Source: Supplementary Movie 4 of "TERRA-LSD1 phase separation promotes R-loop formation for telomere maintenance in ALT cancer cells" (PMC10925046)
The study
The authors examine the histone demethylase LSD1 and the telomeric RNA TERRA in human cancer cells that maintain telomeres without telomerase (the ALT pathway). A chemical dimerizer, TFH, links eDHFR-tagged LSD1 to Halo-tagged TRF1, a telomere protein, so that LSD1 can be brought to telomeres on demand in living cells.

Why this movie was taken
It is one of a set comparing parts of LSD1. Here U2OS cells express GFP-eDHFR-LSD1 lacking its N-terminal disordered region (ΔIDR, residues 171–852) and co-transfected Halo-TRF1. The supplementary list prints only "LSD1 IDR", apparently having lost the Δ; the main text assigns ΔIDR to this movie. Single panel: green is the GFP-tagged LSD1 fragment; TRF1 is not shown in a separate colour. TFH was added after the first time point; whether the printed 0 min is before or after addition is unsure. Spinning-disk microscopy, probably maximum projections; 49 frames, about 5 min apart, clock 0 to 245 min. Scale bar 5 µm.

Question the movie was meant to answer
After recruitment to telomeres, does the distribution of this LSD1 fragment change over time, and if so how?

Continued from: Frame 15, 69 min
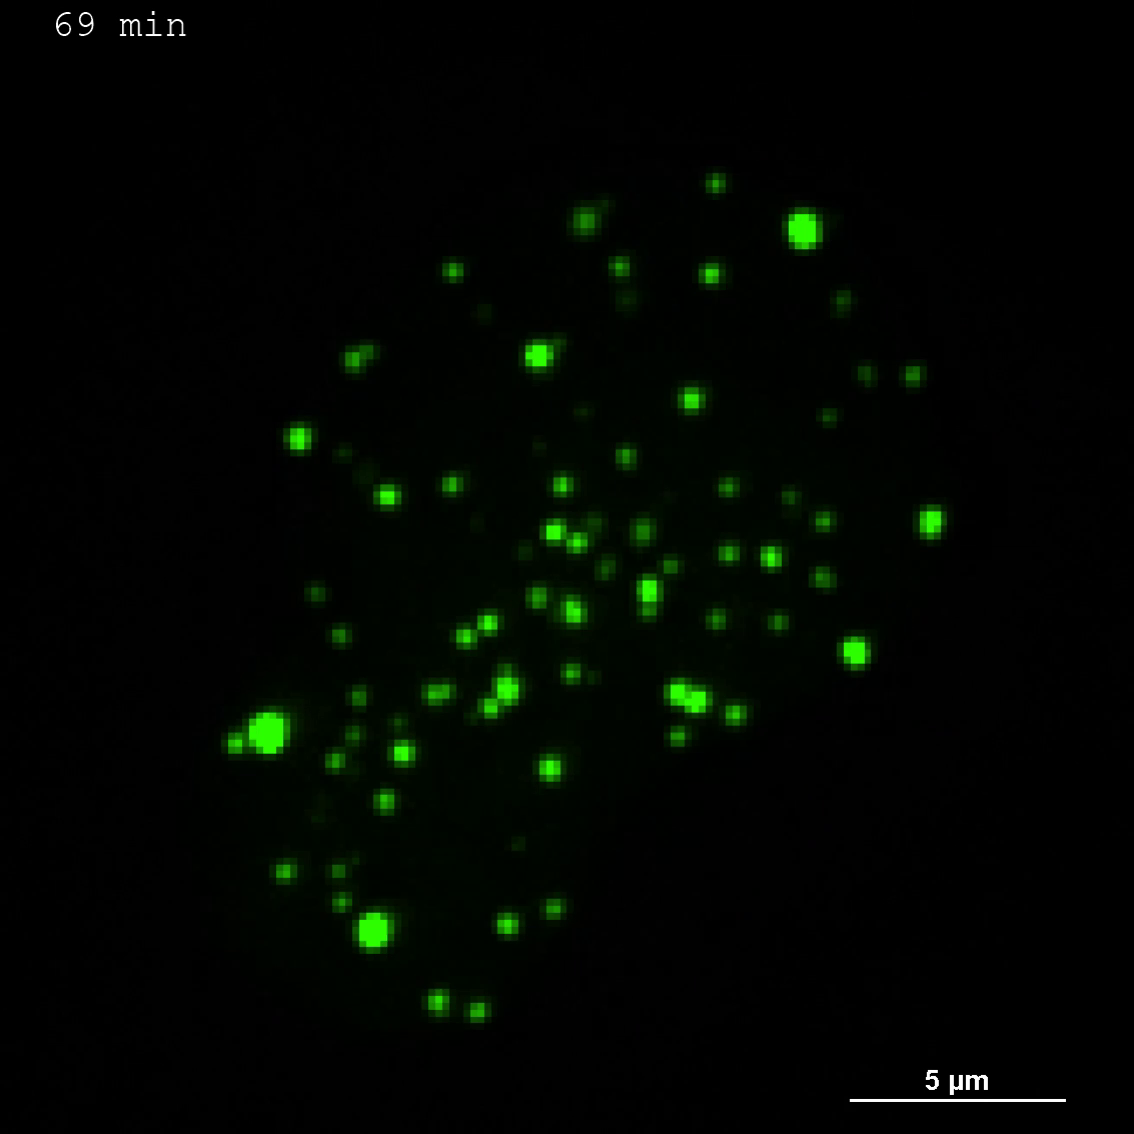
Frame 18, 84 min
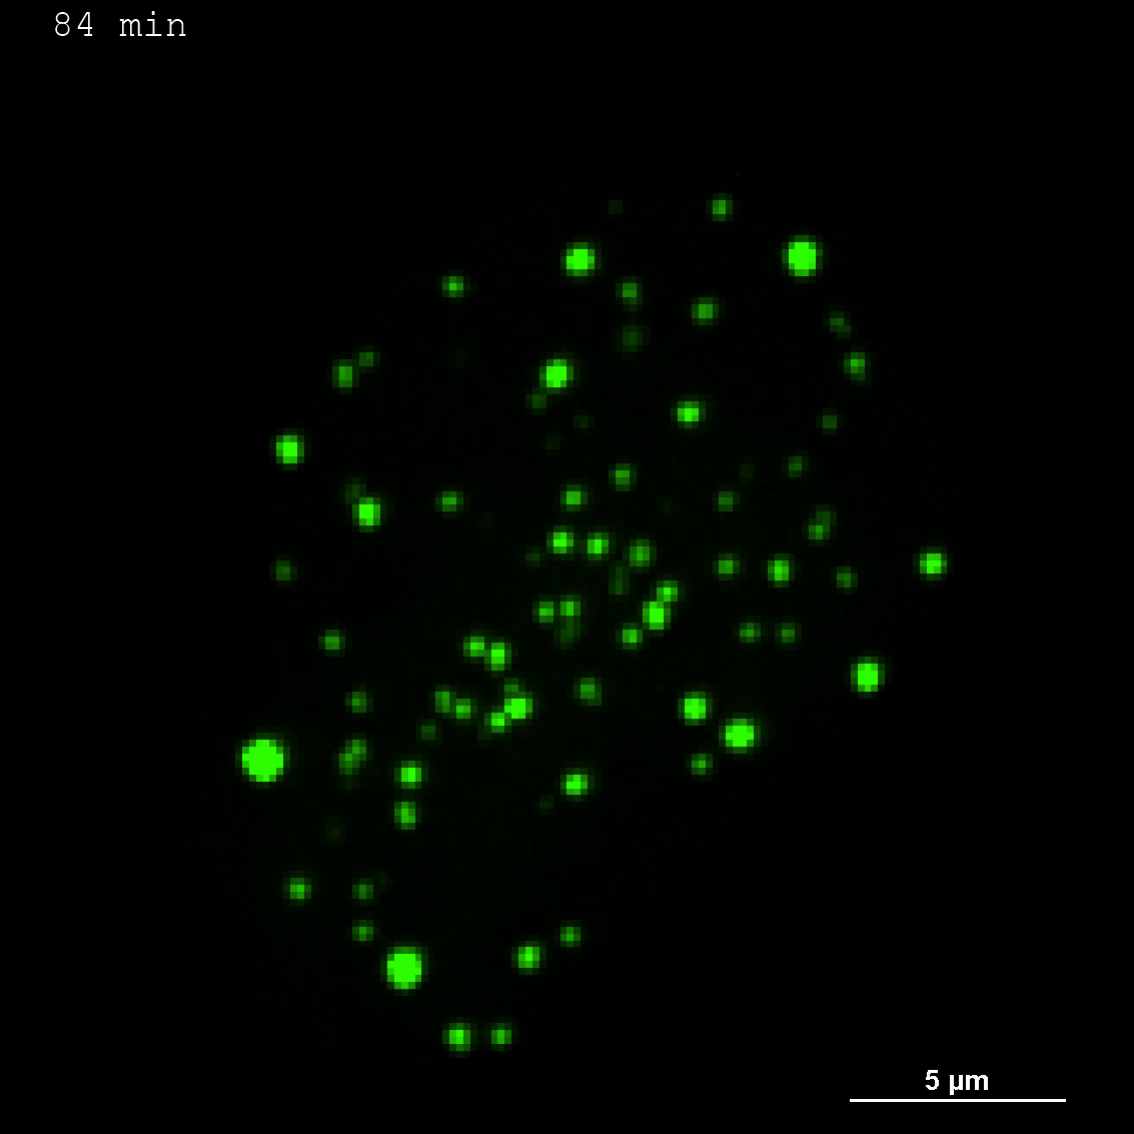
The telomeres still swap partners, but two joins now hold. The small companion of the largest focus, at the nuclear edge, closes in, touches it at 74 min and is no longer separate at 79 or 84 min, a probable capture after a long, slow approach. At the nuclear margin, one of the two bright foci that had touched since 64 min leaves its partner and by 74 min joins the telomere on its other side. The product stays single to 84 min and is about as bright as its two parts together, which favours real association, while the old partners end about 1.2 µm apart.

Elsewhere contact is not binding. A bright central focus comes apart, and one piece moves over 1 µm toward a neighbouring pair. The dim partner I said had vanished into the lower bright focus probably re-emerges as a shoulder at 74–79 min, so that join was not secure.

One upper focus re-brightens, supporting depth movement over loss of fragment. With about 70 foci left, ΔIDR-coated telomeres exchange contacts freely and coarsen only slowly.

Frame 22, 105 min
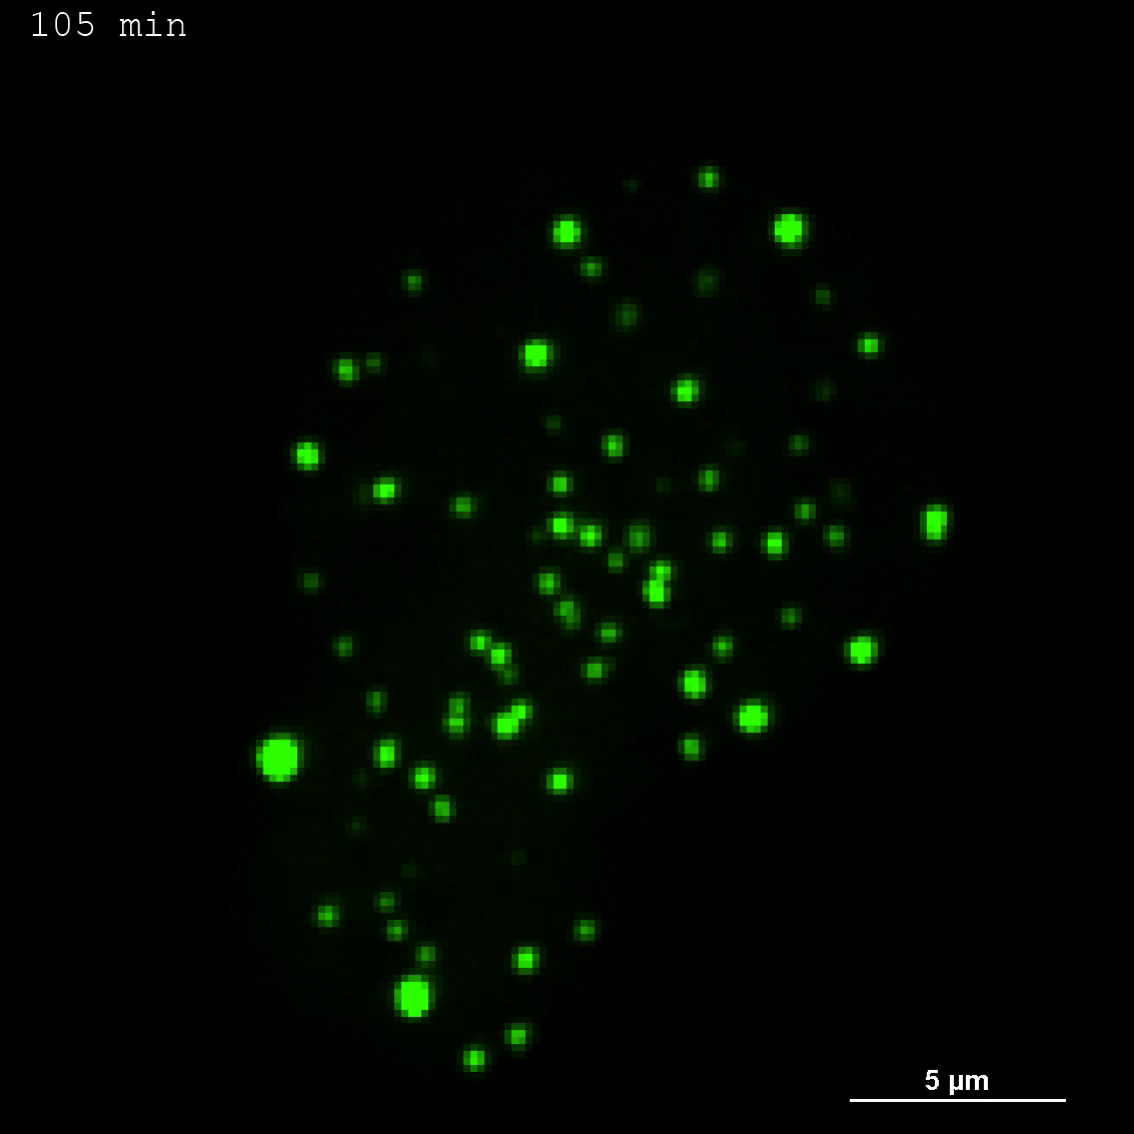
The ΔIDR-coated telomeres keep meeting without generally staying together, and the population falls only slightly. Individual telomeres have also stopped gaining fragment: after roughly doubling since 0 min, their brightness is level from 84 to 105 min, so loading has reached a plateau. The bright central pair coalesces into one spot by 95 min, then stretches into a bar and resolves into two touching foci. Another telomere leaves its neighbour, travels to a bright focus, touches it at 95–99 min and stands about 1 µm away again by 105 min. A small telomere also emerges beside the large focus near the lower end, further evidence that contact there is not secure, although it could have risen from another depth.

Two joins look better. A touching pair beside the largest focus becomes one brighter spot by 95 min and stays so, and the largest focus has not released the companion it took in, supporting real capture. The nucleus lengthens by about 1 µm, so chromatin deformation probably drives some encounters. LSD1's folded domains may help hold the rare stable ones, but ordinary ALT contacts would also suffice.

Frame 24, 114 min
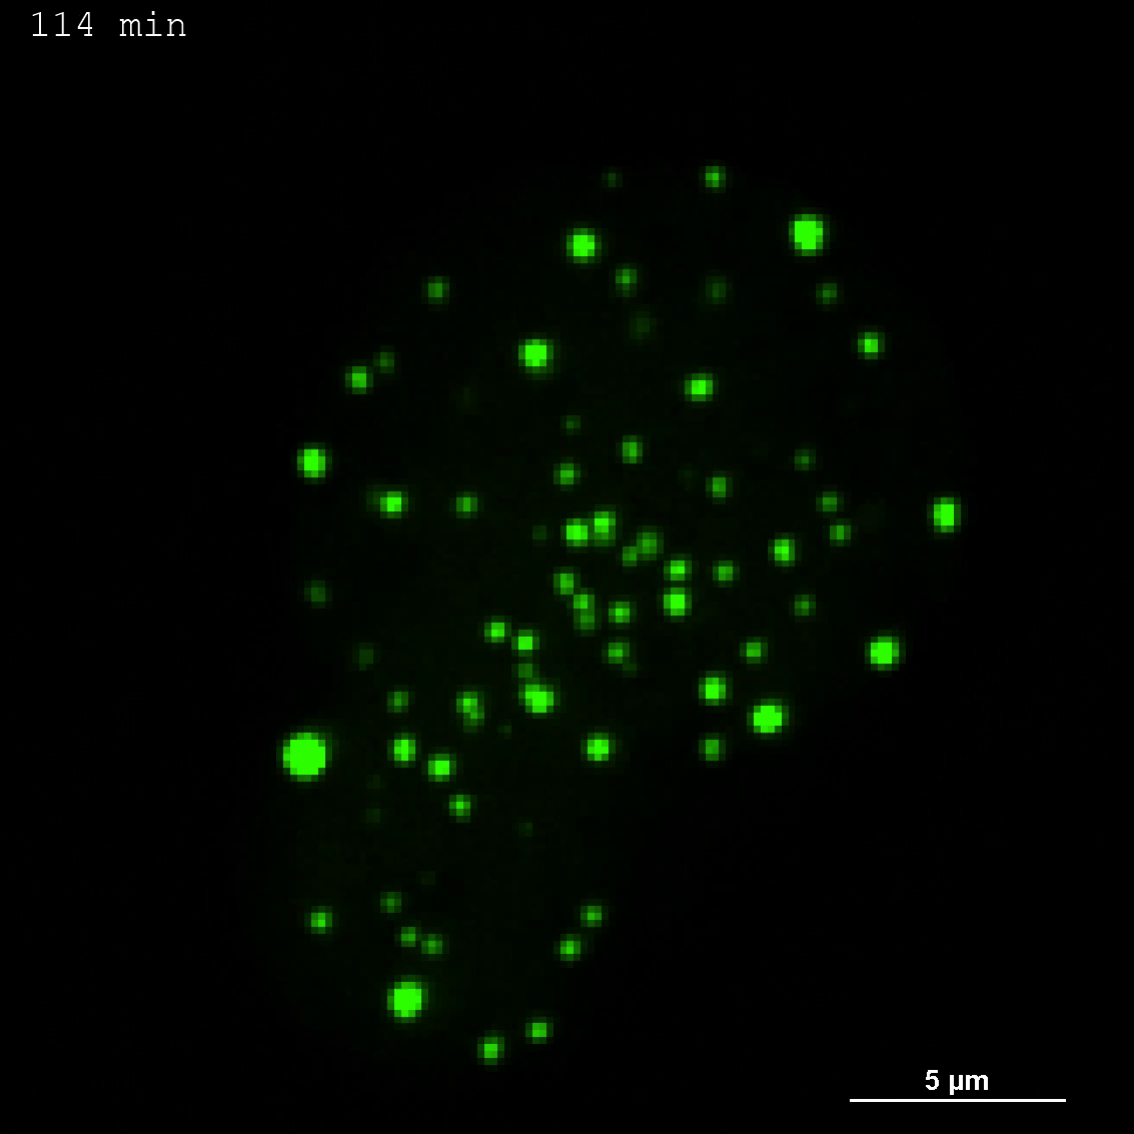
The telomeres again both separate and meet, with no net clustering, so the ΔIDR fragment still does not hold most contacts. One bright central pair, touching at 105 min, stands about 0.8–0.9 µm apart by 109 min and stays apart. The other closes from two touching foci through a bar at 109 min into a single, slightly elongated spot at 114 min, a possible merger that needs to outlast the earlier reversible ones.

At the lower end, the small telomere leaves the large focus (about 1.0 to 1.4 µm) and draws nearer to its dim neighbour, still as a separate focus. Another moves about 1 µm, mostly after 109 min, halving its distance to a partner that hardly shifts, so local chromatin motion adds to the shared drift of the upper and middle nucleus.

The largest focus keeps its captured companion and the pair that joined beside it remains single. The count remains near 70, consistent with rare lasting joins that folded LSD1 domains or ordinary ALT contacts could explain.

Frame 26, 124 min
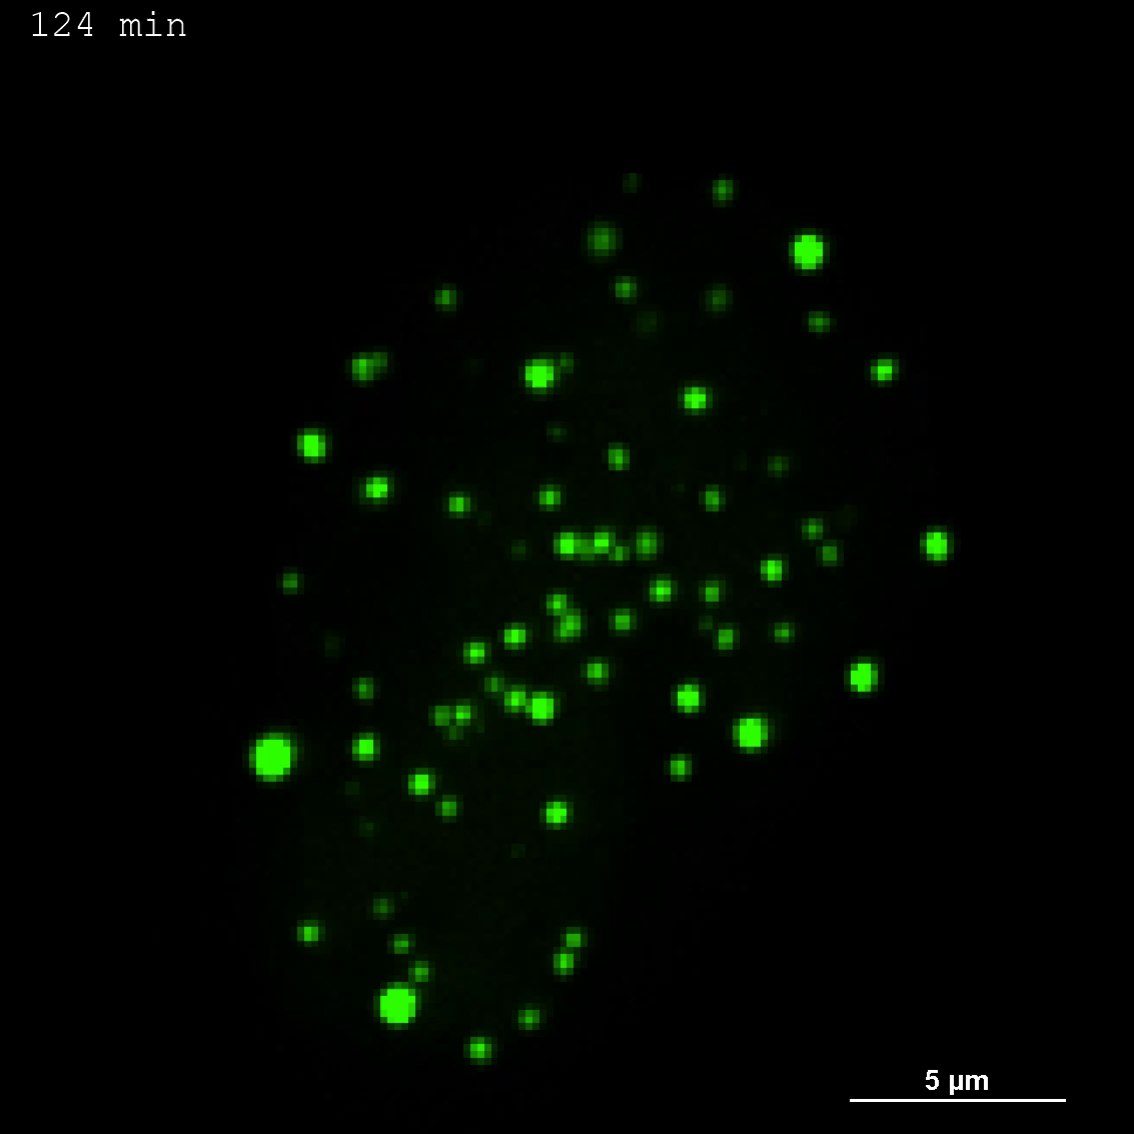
The telomeres again trade contacts without net clustering, and the possible merger I flagged at 114 min does not hold: the elongated bright central focus resolves into two by 119 min, about 0.6 µm apart at 124. Conversely, a bright central pair about 0.75 µm apart draws through a bar into one spot. That spot is no brighter than its parts, so overlap plus a depth shift is as likely as fusion. At the lower end, the small telomere turns back toward the large focus, from 1.4 to under 1.0 µm.

Much of the displacement is shared, with opposite margins moving in opposite senses as the nucleus turns. One telomere below the central crowd outruns this, moving about 1.8 µm, mostly before 119 min, perhaps by local chromatin motion. An upper focus dims and broadens, fitting movement out of focus.

The largest focus and the joined spot beside it stay single. About 70 foci remain, so the ΔIDR fragment stays telomere-bound while lasting joins remain rare.

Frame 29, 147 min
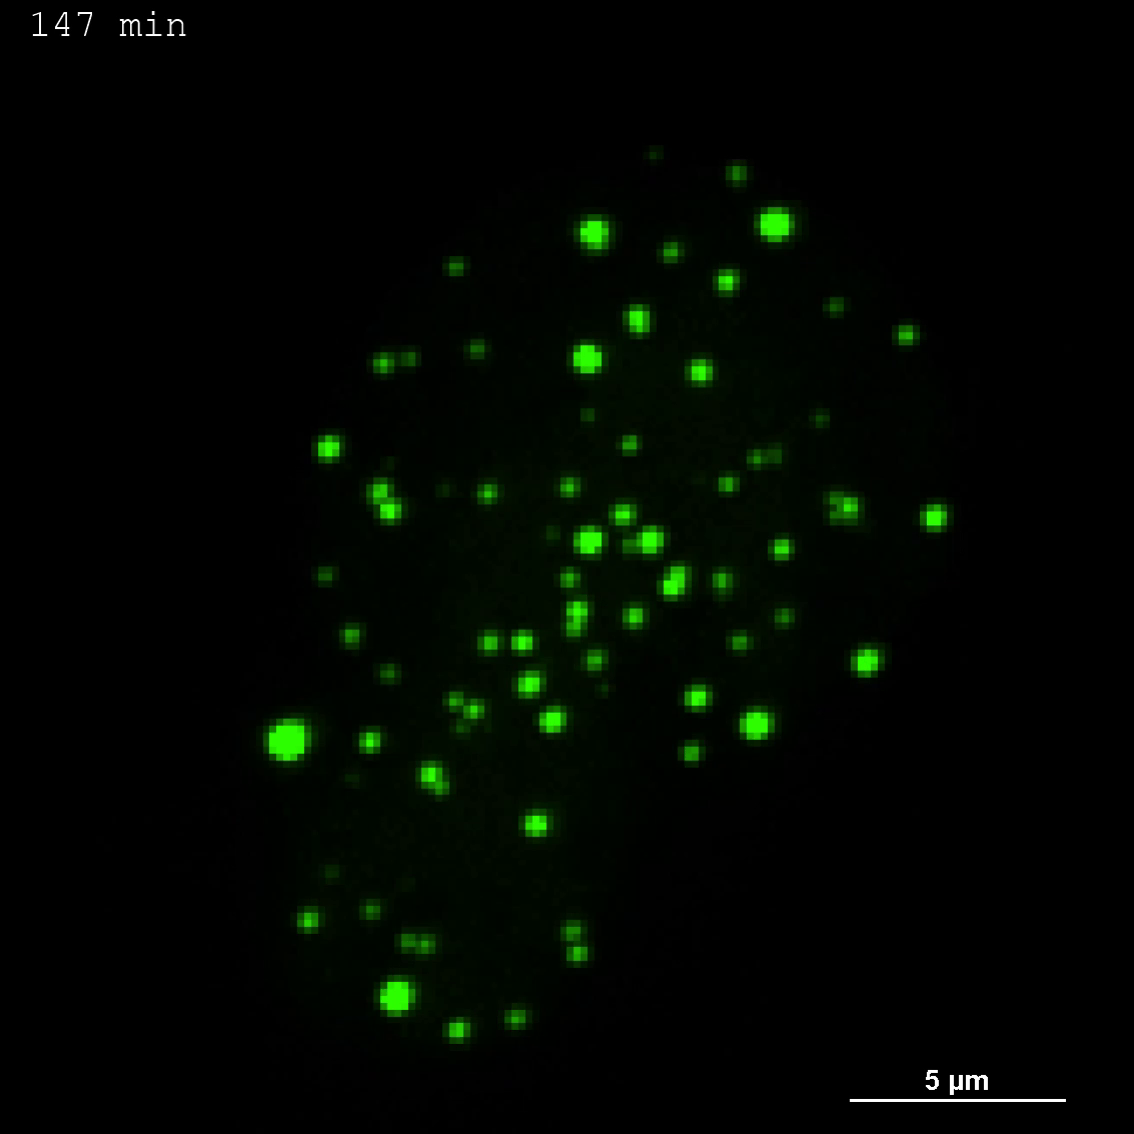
The telomeres still meet and part without net coarsening, so the ΔIDR fragment stays bound but does not lock most contacts. The clearest reversal lies below the central crowd, where two bright telomeres draw together until they overlap at 135 min, then stand about 1 µm apart at 147 min. At the lower end, the small telomere again leaves the large focus (under 1.0 to about 1.4 µm) and now sits beside its dim neighbour.

One join looks better. In the central row, a dim telomere presses into the brightest focus by 129 min, and the two form a single round spot at 135 and 147 min. Several other pairs end as touching doublets, unproven as mergers.

Several upper foci brighten two- to threefold, including the one that had dimmed and broadened, while most other telomeres dim by 10–20% between 135 and 147 min. Opposite changes in one nucleus fit a shift in focal depth, or a tilt of the nucleus, better than fresh loading or loss. The largest focus remains intact and the count is still 70 or slightly more, as ordinary ALT encounters with rare lasting joins would predict.

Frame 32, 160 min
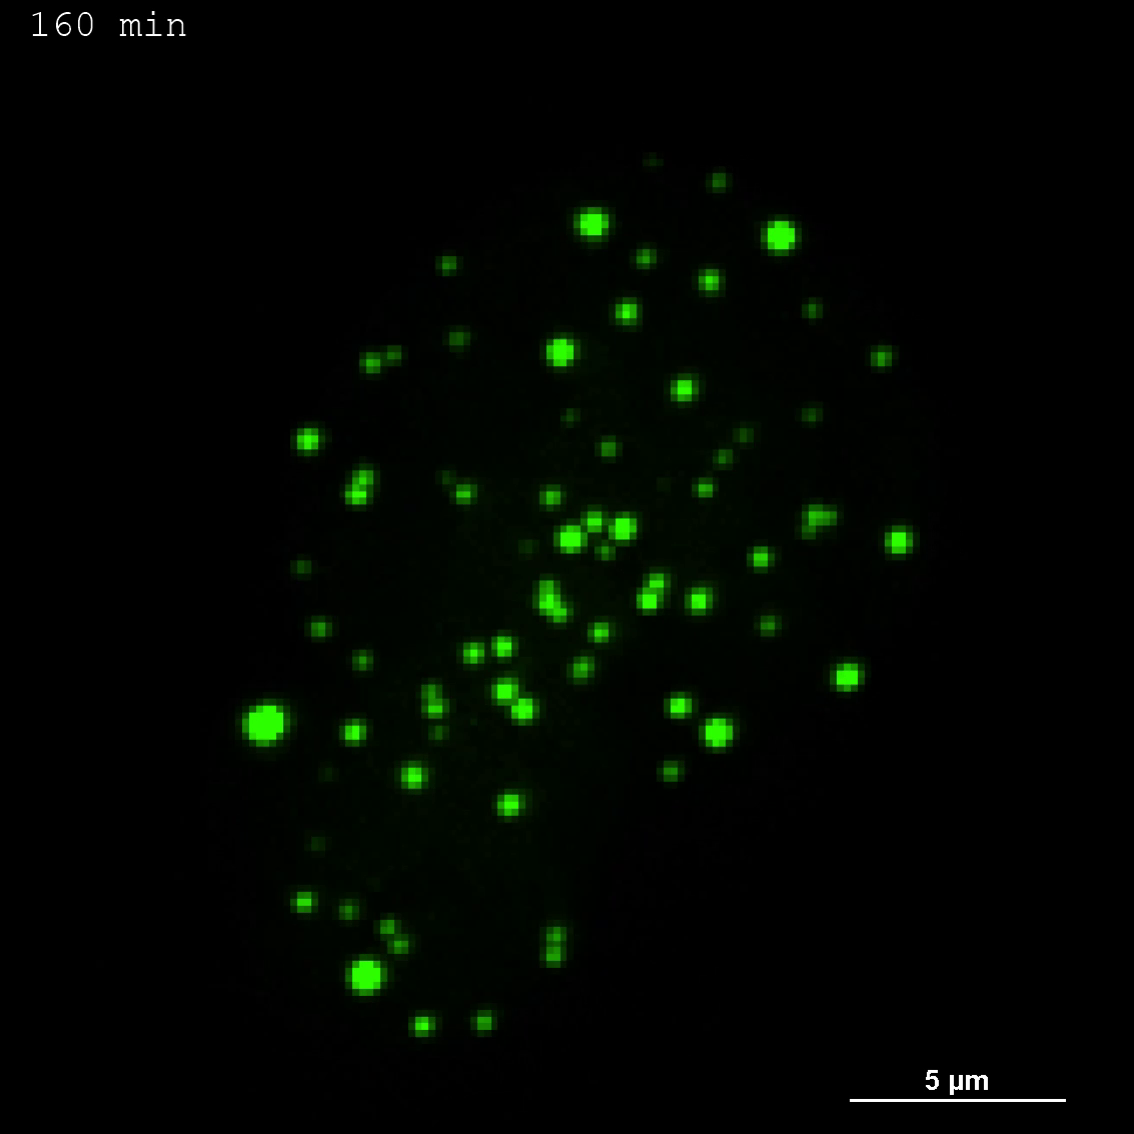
The telomeres produce one convincing join in this interval while most contacts remain exchangeable. To one side of the central crowd, two dim telomeres about 1.5 µm apart close to roughly 0.8 µm by 150 min and become a single, brighter focus at 155 and 160 min. The brightening favours real association, although stacking in depth remains possible. Another doublet, inward from the largest focus, opens to about 0.5 µm at 150 min and is single by 155 min, a less certain merger.

Elsewhere, a bright central spot splits, closes and splits again, and the pair that had parted below the crowd returns from 1.0 to 0.6 µm without fusing. A dim central telomere draws into its neighbours, forming a lobed chain whose members stay distinct.

The nucleus shifts sideways by about 0.5 µm, carrying most telomeres with it. The largest focus stays intact and about 70 foci remain, so the ΔIDR fragment still supports only occasional lasting joins, which ordinary ALT encounters could explain.

